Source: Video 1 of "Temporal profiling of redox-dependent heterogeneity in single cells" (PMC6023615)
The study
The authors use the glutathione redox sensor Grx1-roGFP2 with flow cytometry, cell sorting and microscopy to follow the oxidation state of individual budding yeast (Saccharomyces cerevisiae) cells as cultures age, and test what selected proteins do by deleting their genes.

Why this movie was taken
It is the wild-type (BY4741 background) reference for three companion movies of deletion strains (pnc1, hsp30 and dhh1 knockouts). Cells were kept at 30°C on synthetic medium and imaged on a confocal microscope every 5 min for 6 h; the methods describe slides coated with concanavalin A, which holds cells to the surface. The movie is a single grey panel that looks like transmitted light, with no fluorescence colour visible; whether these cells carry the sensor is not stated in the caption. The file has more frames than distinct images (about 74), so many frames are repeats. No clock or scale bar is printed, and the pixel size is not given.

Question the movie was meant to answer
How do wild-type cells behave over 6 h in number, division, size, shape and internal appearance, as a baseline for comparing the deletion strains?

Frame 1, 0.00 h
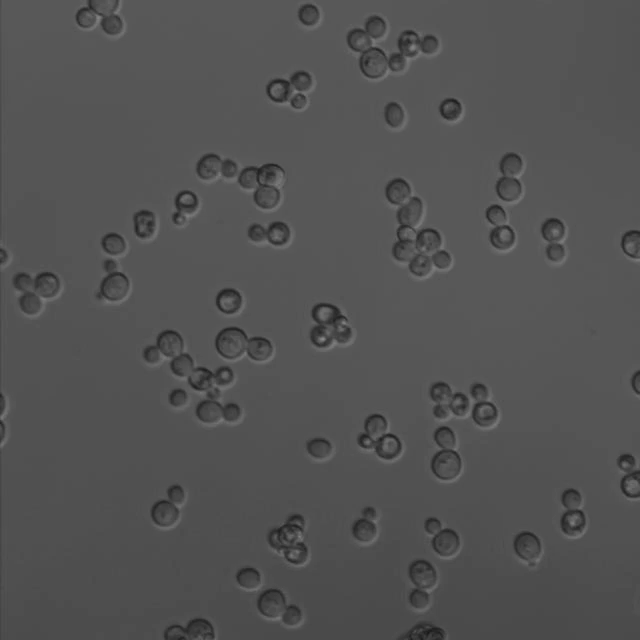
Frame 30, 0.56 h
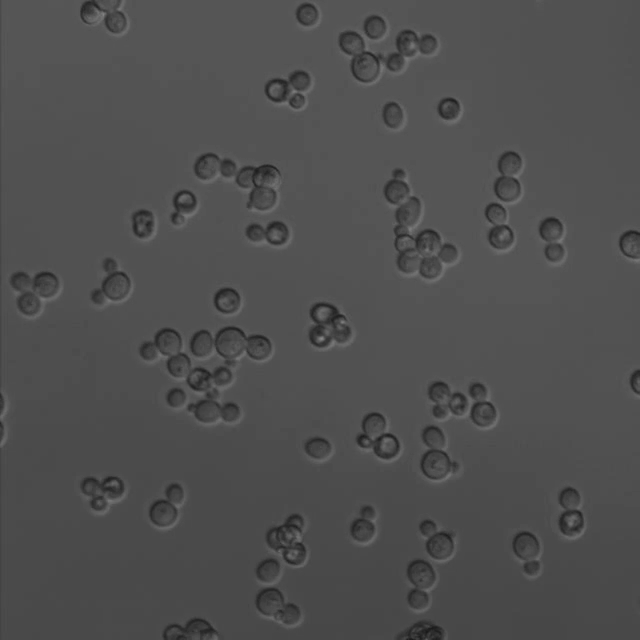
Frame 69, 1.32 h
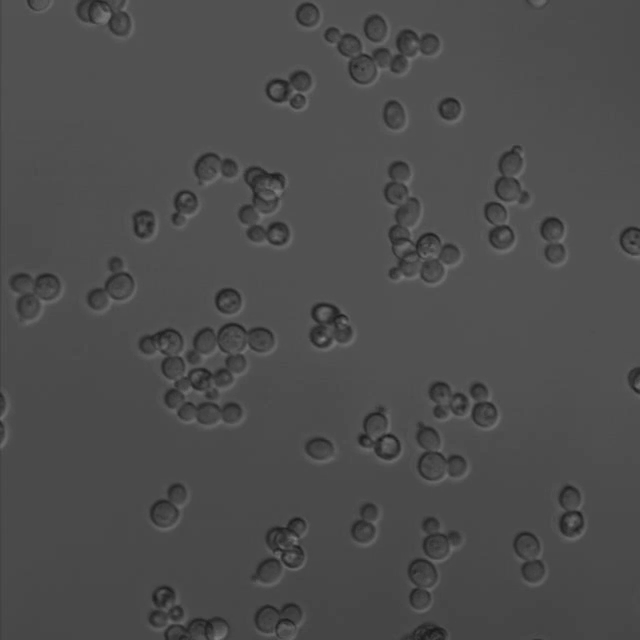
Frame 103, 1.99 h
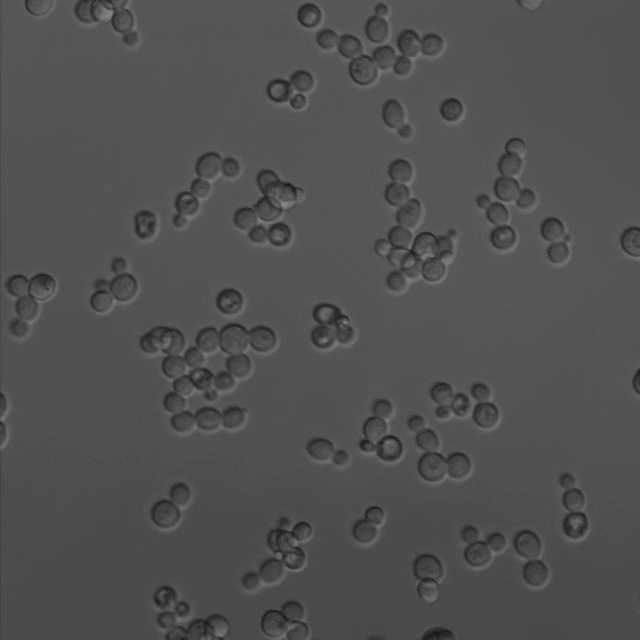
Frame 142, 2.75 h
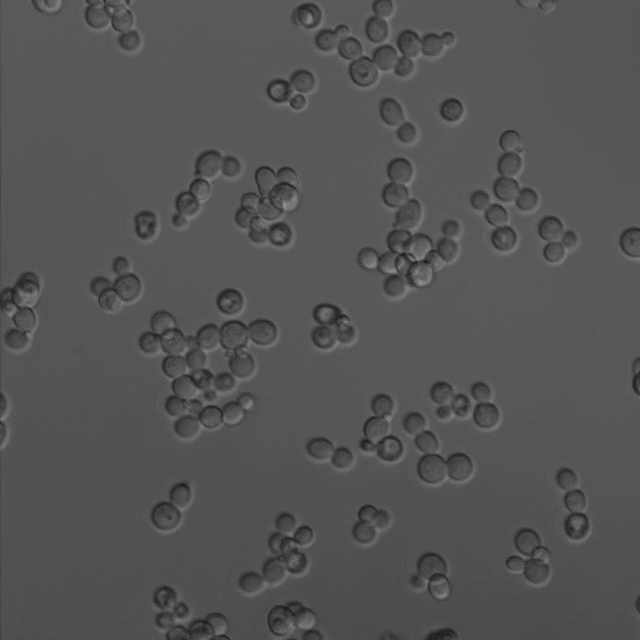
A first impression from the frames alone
Cells in one tight refractile group diverge: the lower large cell clears and smooths without budding while the oval cell above stays refractile. Seen in the close-up: at 0.00 h the lower-left cell holds a bright inclusion and strong texture; the inclusion weakens from about 2.2 h, the cell is much smoother by 3-4 h and stays smooth and unbudded to 6.00 h. The touching oval cell and small bright body keep their look throughout, so focus or medium cannot easily explain the difference. The notes called this group unchanged. Inference: clearing and Start are separable steps of exit from dormancy; this cell may have remobilised vacuole or lipid stores, or resumed growth, yet not reached Start. Loss of contrast in a dying cell is an alternative.

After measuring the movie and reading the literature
A resting yeast cell clears without budding
In a clump of resting yeast cells, one loses its bright internal spot and smooths out over about three hours but makes no bud in six, while the neighbour touching it stays bright; three of eleven other cells followed also cleared, one of which then budded, so this may be ordinary, uneven waking from rest, although no test of whether the cell was alive exists.

What cannot be tested comes first. The movie has no viability dye, no z-stack and no organelle or cell-cycle marker, and it stops at 6 h. It can show that one cell changes its look without budding; it cannot show why.

Starved yeast often look bright and grainy in transmitted light, and after feeding they lose this look and bud, unevenly. In a tight clump near the centre, the lower-left cell starts with a bright inclusion and coarse texture. Its internal variation falls from 21 to 13 grey levels and its peak above background from 52 to 13. The inclusion dims for two hours, then drops from 36 to 19 between 2.57 and 2.75 h. No bud appears by 6.00 h. The oval cell touching it stays bright. The cell's rim keeps its sharpness through the fall, so the whole cell did not leave focus, although the inclusion alone may have moved. A fourth cell in the clump also lost texture, which the first reader missed.

I applied one rule to 12 hand-picked cells: texture at 3-4 h no more than three quarters of the start. Four clear (LL, D, G, J) and eight do not. Of the four, G swelled and budded near 5 h, LL and J have no bud clearly their own by 6 h, and D is unresolved. In the dhh1 movie one cell cleared and later budded and another cleared and did not. The hsp30 movie was unclear and the pnc1 movie uninformative.

Uneven waking from rest fits best, at about 55%. Clearing preceded budding in G and in the dhh1 cell, and LL had only 3.3 h left after its steep fall. Several measurements count against it. Only one of four clearing cells clearly budded. LL stopped growing after about 1.5 h, before its inclusion vanished. J's texture measure rose again late, probably through crowding. Cell A grew yet failed the rule, at 0.79. Death remains possible, as does an inclusion leaving focus. Mobilised stores and a block before Start are untested.

The source paper does not discuss this in the text or figures I opened, including Fig. 7B and its growth supplement. The nearest paper opened reports spores losing refractility hours before budding; others report delays of hours, cells that never return and lipid use on regrowth. What is left as new is small: a few vegetative cells that clear without budding for hours.

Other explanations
1. Death or loss of membrane integrity: ~20%. For: no bud, flat size after ~1.5 h, no viability dye. Against: sharp outline kept, no shrinkage or lysis; look-alikes G (video 1) and one video 4 cell bud after clearing.
2. Inclusion moved or rotated out of the focal plane within the cell: ~15%. For: final fall takes ~10 min; no z-stack. Against: slow dimming for 2 h before, and lasting fall in texture. Whole-cell or whole-field defocus is disfavoured by unchanged rim sharpness.
3. A permanently arrested (senescent) but living cell: ~8%; 6 h cannot separate it from slow exit.
4. Lamp, compression or display artefact: ~2%. Against: no shared step in other tracked cells; background moves ~2 grey levels.

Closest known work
NEAREST, PMC10118125 (opened by passages): budding-yeast spores are highly refractile, darken and start growing after germination is induced, with lowest optical density at ~3 h and buds at ~6 h. Same: clearing hours before budding. Differs: spores, not starved vegetative cells.
PMC5798409 (opened by passages): starved cells take <2 h or 2-6 h to bud, depending on volume and age. Clearing not described in the passages read.
PMC6177259 (opened by passages): ~90% of 7-day cells with globular mitochondria do not divide again in 12 h. Marker is mitochondrial shape.
PMC8882848 (opened by passages): lipid-droplet consumption imaged during regrowth, BY4741; fluorescent dye, not transmitted light.
PMC8594939 (opened by passages): fate divergence on entry to quiescence; up to ~80% re-enter within 5 h.
PMC7403446 and PMC4850707: search abstracts only.
LEFT AS NEW: only that a few vegetative cells clear in transmitted light with no bud for hours; described here in a handful of hand-picked cells.

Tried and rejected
A check crop was misplaced (corrected). Full-circle rim fits were unreliable for LL, oval, lower-right and B; the arc fit of a check was preferred. Tracks of cell I (video 1) and several cells in videos 2, 3 and 4 jumped to other cells or were lost and were not used. The early reading that cell J budded was withdrawn: the bud appears to belong to the cell above. The early reading that cell A cleared was withdrawn: it fails the rule at 0.79. Field focus jump and whole-cell defocus were tested and not supported. Cells were picked by eye, so no frequency is claimed. Searches on Whi5 and phase imaging found nothing closer.

